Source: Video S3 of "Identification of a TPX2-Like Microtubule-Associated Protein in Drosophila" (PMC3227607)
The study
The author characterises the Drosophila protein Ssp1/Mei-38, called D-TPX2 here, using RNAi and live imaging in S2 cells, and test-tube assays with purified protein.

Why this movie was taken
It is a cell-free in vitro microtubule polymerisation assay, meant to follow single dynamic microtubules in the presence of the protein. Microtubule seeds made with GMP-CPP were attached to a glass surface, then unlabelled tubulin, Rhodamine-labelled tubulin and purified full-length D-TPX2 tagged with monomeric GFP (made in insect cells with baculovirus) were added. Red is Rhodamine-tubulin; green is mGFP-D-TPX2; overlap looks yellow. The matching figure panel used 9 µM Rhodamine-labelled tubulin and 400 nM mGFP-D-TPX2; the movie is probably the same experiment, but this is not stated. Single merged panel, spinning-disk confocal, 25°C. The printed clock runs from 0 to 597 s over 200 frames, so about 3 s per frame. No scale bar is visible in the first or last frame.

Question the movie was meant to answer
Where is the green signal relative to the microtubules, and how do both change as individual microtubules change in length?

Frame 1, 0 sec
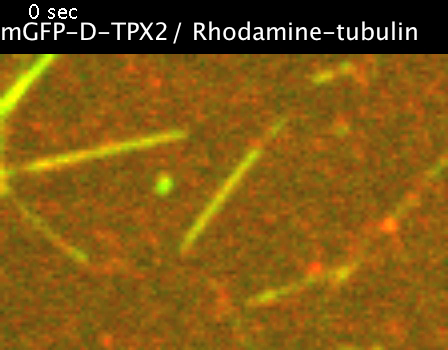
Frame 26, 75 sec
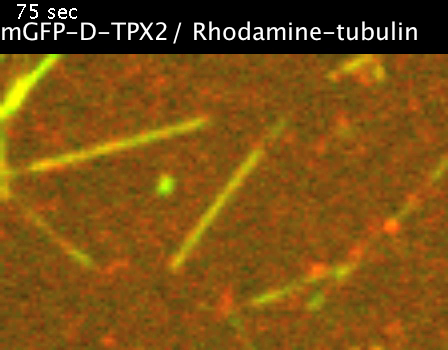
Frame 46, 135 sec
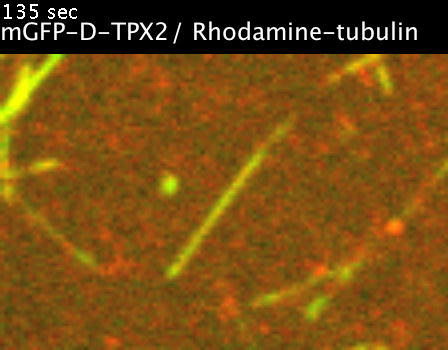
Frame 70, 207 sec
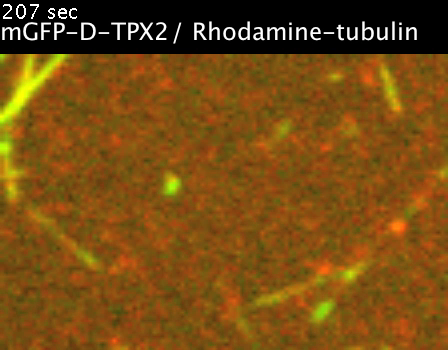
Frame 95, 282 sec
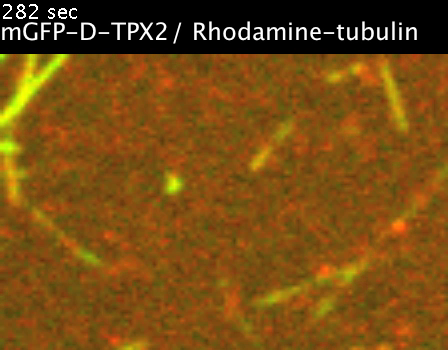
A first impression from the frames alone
A D-TPX2-poor lattice zone reappears at the same seed-extension junction in successive growth cycles. Frames: the central microtubule has a weakly decorated gap between the faint end piece and the bright extension at 0 s. It has one again during regrowth, most clearly at 441-510 s. The left filament likewise leaves a weak stretch between its base and the coated segment, both at 0-135 s and when regrown at about 375-477 s. Soluble D-TPX2 had minutes to fill these places and did not. Inference: D-TPX2 may read a lattice property that changes at the GMP-CPP/GDP boundary, such as nucleotide state, spacing, protofilament number or a defect. Other options are blocked access by the surface anchor, or a seed end with few protofilaments.

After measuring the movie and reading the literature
Weak protein gap is part of the seed
On one of two filaments the dim gap between a microtubule's stable piece and its growing part is real, but it stays when the growing part is gone and is about as dim as the stable piece's other end, so it looks like uneven coating rather than a special boundary.

Three limits come first. Seeds carry no separate label, so the seed is inferred from what fails to disassemble. Red speckle (SD 10.7 against seed signals of 16-31) makes tubulin a poor normaliser on the seed. And only one of the two filaments named gives a clean view.

The first reader saw a D-TPX2-poor zone where the central microtubule's faint end piece meets its bright extension, said it reappeared in successive growth cycles, and proposed that the protein reads a lattice change there.

After correcting about 12 px of drift, the dark zone on the central filament is real: green is below 0.6 of the neighbouring patch in 200 of 200 frames and below 0.6 of the extension in all 153 frames that have one. But it does not reappear. Its depth is the same with and without the extension (14.1 and 14.5), and it lies inside the point where shrinkage stops in both catastrophes. It is a permanent weak place on the stable piece, conspicuous when a bright extension grows beside it. Nor is it clearly poorer than the far end of that piece: the green difference is -0.4±1.1, +2.9±0.8 and +4.9±2.0 in three windows. What stands out is a static bright patch between them. Two of two non-growing filaments examined also carry fixed patches and weak stretches.

Some measurements go the other way. Segment fits with the extension on put the gap below the distal level (9-12 against 21-24), and its green/red ratio is lower in frames 1-50 (0.52 against 0.74). The distal end may also be dimmed by blur. A mild local depletion through blocked access or a defect is not excluded; the zone is 0.4-0.5 µm, close to the optical blur.

The left filament does not support a general rule. It meets a bright crossing bundle, and tubulin falls to about one fifth, as D-TPX2 does, which the reader named as refuting.

I conclude, for this one filament, that the zone is the weakly decorated end of an unevenly coated stable piece; the cause of the unevenness is untested. The paper plots it without comment: Fig. 4D shows this filament with the dark stripe in the GFP kymograph, while the legend calls binding uniform; the passages and Methods read do not mention it. Vertebrate TPX2 fragments prefer GMPCPP seeds, and Xenopus TPX2 forms puncta on GMPCPP microtubules. A weaker signal on the seed here is a lead only, since the per-tubulin test failed and the bright patch contradicts it.

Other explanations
1. D-TPX2 senses a GMP-CPP/GDP boundary (first reader). For: a sharp green step at about 63 px in both growth cycles. Against: the gap is inside the stable piece, with the same depth when no dynamic lattice adjoins it; the left filament shows no green/red deficit relative to its extension. About 7%.
2. Seed end with blocked access, a defect or few protofilaments. For: fixed place; proximal level below distal in the extension-on fits. Against: direct amplitudes show no extra green loss relative to the distal end. Not separable from simple patchiness at this resolution. About 15%.
3. Less polymer or defocus. Central: no red dip at the gap (20-31 against 18-23 distal), but red speckle makes this weak. Left: probably sufficient, with blur from the crossing bundle.
4. Drift, bleaching, saturation or splice artefact. Against: fixed in the drift-corrected frame, little bleaching or saturation. Under 3%.
5. Seed and extension are two separate or annealed pieces. A bend is seen near the junction. Untested, about 5%.

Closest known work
Nearest opened: PMC3227607 (source; passages, Methods end and Fig. 4): the same filament, gap visible in the kymograph, not discussed. Left as new: only the measurement that the gap is permanent and lies inside the stable piece.

PMC5679754 (passages opened): vertebrate TPX2 fragments strongly prefer GMPCPP seeds over the GDP extension, and bind 13- and 14-protofilament microtubules similarly. Same: TPX2 on GMPCPP-seeded dynamic microtubules. Differs: here green is weaker on most of the apparent seed; no junction gap is described in the passages read. It cites Roostalu et al. 2015 (not found or opened) for higher affinity at growing ends and GMPCPP lattice.

PMC6959270 (passages opened): Xenopus TPX2 with tubulin forms puncta along GMPCPP microtubules at 50 nM or more. Same: uneven TPX2 on stable polymer. Differs: those fuse like liquid; the patches here stay fixed for 10 min.

PMC2761489 (EB1) and PMC9589210 (tau patches): openings only, related in kind.

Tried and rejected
A first gap box at 42-50 px overlapped the bright patch and was replaced by 51-58 and 52-57. Free-centre red fits failed for the patch with extension on; fixed-centre fits replaced them. Box-segment fits are blur-limited, and their 'off' set included early regrowth, so strict windows were used in a check. The green/red comparison of seed parts was demoted after the red speckle null. Two other growing filaments (upper right, lower left) could not test the gap, as no clear seed is in view, and upper-right traces switch on and off abruptly. Searches for the 2015 TPX2/chTOG and TPX2 kinetics papers did not return them.

